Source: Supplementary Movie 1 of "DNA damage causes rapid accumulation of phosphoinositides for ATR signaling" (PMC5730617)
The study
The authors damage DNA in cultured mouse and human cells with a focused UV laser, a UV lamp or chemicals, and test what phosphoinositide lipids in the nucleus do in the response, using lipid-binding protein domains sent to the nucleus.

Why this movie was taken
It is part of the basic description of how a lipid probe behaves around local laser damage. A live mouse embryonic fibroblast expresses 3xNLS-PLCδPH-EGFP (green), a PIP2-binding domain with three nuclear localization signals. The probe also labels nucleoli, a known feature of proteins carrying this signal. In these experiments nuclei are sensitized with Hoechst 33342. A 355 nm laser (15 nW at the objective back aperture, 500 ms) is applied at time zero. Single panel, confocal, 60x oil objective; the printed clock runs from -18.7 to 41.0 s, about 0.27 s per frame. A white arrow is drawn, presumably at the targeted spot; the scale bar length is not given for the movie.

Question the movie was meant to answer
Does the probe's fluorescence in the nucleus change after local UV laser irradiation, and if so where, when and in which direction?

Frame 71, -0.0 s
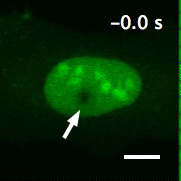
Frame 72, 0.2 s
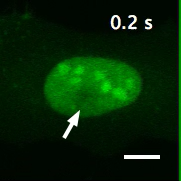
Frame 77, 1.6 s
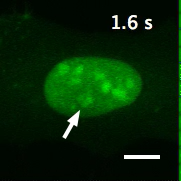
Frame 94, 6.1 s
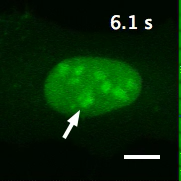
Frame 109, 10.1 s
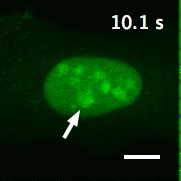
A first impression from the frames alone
The probe is lost, then over-accumulates within seconds, holds, and is only partly released. Seen: a dark core at the pulse turns into a patch brighter than the surrounding nucleoplasm by 1.6 s. It matches the brighter nucleoli by about 6 s, holds to about 20 s, then slowly returns about a quarter of its gain (values from the notes). Known: mixing or recovery of bleached EGFP can only restore the old level. Inference: binding sites form on damaged chromatin in seconds and decay slowly after a delay. The delay before release suggests that site making and site removal balance for a while. PIP2, or poly(ADP-ribose) holding the basic localization signals, could both supply the sites.

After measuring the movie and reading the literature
Lipid probe gathers at damage, then partly leaves
In the one cell filmed, a lipid-binding probe bleached by a UV laser spot refills within about a second, piles up to roughly one and a half times its old level, and later loses a quarter to a third of that gain; the pile-up is the paper's own result, while the later loss is a single-cell observation of unknown cause.

The count comes first: one cell, one pulse, one movie. No test of cause can be run on it, and no other movie exists.

What the first reader saw is there. At the pulse the probe in the spot drops to 0.56 of its former brightness, returns in a little over one second, and climbs to 1.52. It equals the nucleoli at about 6 s. None of 60 patches elsewhere did this. The centre then stays level until about 18 s, while the summed extra fluorescence still grows because the bleached surround is refilling. By 41 s the spot has lost about 25-37% of its gain, depending on the radius measured. None of 300 comparison discs and none of five nucleoli fell similarly, so the fall is local.

Some measurements go against the fuller story. A delayed start of release was clearly preferred in only 10 of 16 ways of measuring it, and immediate decay won in three. The plateau is therefore seen, but a true delay, and the balance of site making and removal inferred from it, is not established. The centre falls while the rim holds, edges soften slightly and the nucleus dims faster late in the movie, so movement in depth or spreading remains possible.

The overshoot is the paper's own result. The text describes it for this movie, and Figure 3 plots it with controls. EGFP with the localization signals alone gains about 6% at 1 nW and 10% at 15 nW, against 18% and 34%. This corrects the reader's premise that a non-binding probe can only restore the old level. The pocket mutant gains little and dead cells do not recover. The PIP2 reading is supported but incomplete. The mutant also loses positive charge and still exceeds the EGFP control. A deacetylase inhibitor brings the probe near background, and SF1, the proposed carrier, accumulates far more slowly than the probe. Depleting four lipid kinases left this probe's gain unchanged, whereas SF1 depletion roughly halved it. I found no PARP test. The dye check was at 1 nW only; photoconversion is a known hazard, but a spot that is dark first and rises over seconds argues against it.

What remains is the late local loss. Published 1 nW curves are flat to 40 s, and 15 nW data appear as magnitudes only. It may reflect high power or this cell alone. Repeating at 1 and 15 nW in many cells, in depth, for minutes, with the EGFP control and PARP inhibition would decide.

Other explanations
1. Hoechst green photoproduct as main signal: about 5%. For: documented with a high-power 405 nm laser (PMC6392149); the paper's check was at 1 nW, not 15 nW. Against: dark first, then rising over seconds; EGFP-3xNLS at 15 nW gains about 10%. A minor part is not excluded.
2. NLS/EGFP retention alone: about 3% as sole cause; about 10 of 34 points at 15 nW as a part.
3. General charge or opened-chromatin binding, poly(ADP-ribose) included: about 22% as the main source. For: seconds-scale rise, charge-removing mutant, TSA effect, unaffected by kinase depletion. Against: PIP2 staining at the site, opposite wortmannin effects on two probes, SF1 dependence. No PARP test was found in the sections read.
4. Late loss from imaging bleaching: about 10%. Explains about half of the raw fall, but 5 of 5 nucleoli and 300 of 300 discs do not show the corrected part. A slowly exchanging fraction bleached in place is not excluded.
5. Late loss from axial movement or spreading of damaged chromatin: about 25%. For: centre falls while the rim holds; edges soften slowly. Against: summed in-plane excess falls 22% too; patch substructure stays correlated at 0.97. Axial movement cannot be tested in a single plane.

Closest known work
PMC5730617 (source; opened): the nearest. Same probe, same overshoot, controls; pooled 1 nW curves stay flat and no release is described. What is left as new is the late local fall at 15 nW in one cell. PMC9136457 (review of the field that describes the source work as its own; passages opened): recruitment within seconds; cites Btk-PH kinetics of about 25 s from Kumar et al. 2010; no PH-domain release in the passages read. PMC6392149 (opened): Hoechst photoconversion can mimic recruitment; 405 nm at high power, no dark phase in passages read. Abstracts only: PMC9023293 (PARP2 recruitment and PAR-dependent exchange), PMC12913851 (Hoechst-based tracking of chromatin remodelling at UV-laser sites).

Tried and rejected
Duplicate frames, saturation, lateral drift: not present. Raw fall of 48-56% rejected as an overestimate. A firm release delay rejected: it first looked preferred by about 15 AIC units in one normalization, but held in only 10 of 16 combinations. General focus or bleaching loss not favoured: 5 of 5 nucleoli and 300 of 300 discs stable, although edges soften slowly. General nuclear dimming has its best break at 10.5 s (far nucleoplasm) and 24 s (nucleoli), so no shared onset at 17-20 s. Brightening at x75,y117 lies beside the drawn arrow and was excluded. A satellite spot near x77,y107 could not be separated from the refilling ring. Eight literature searches gave no report of late release or PARP dependence of this probe.

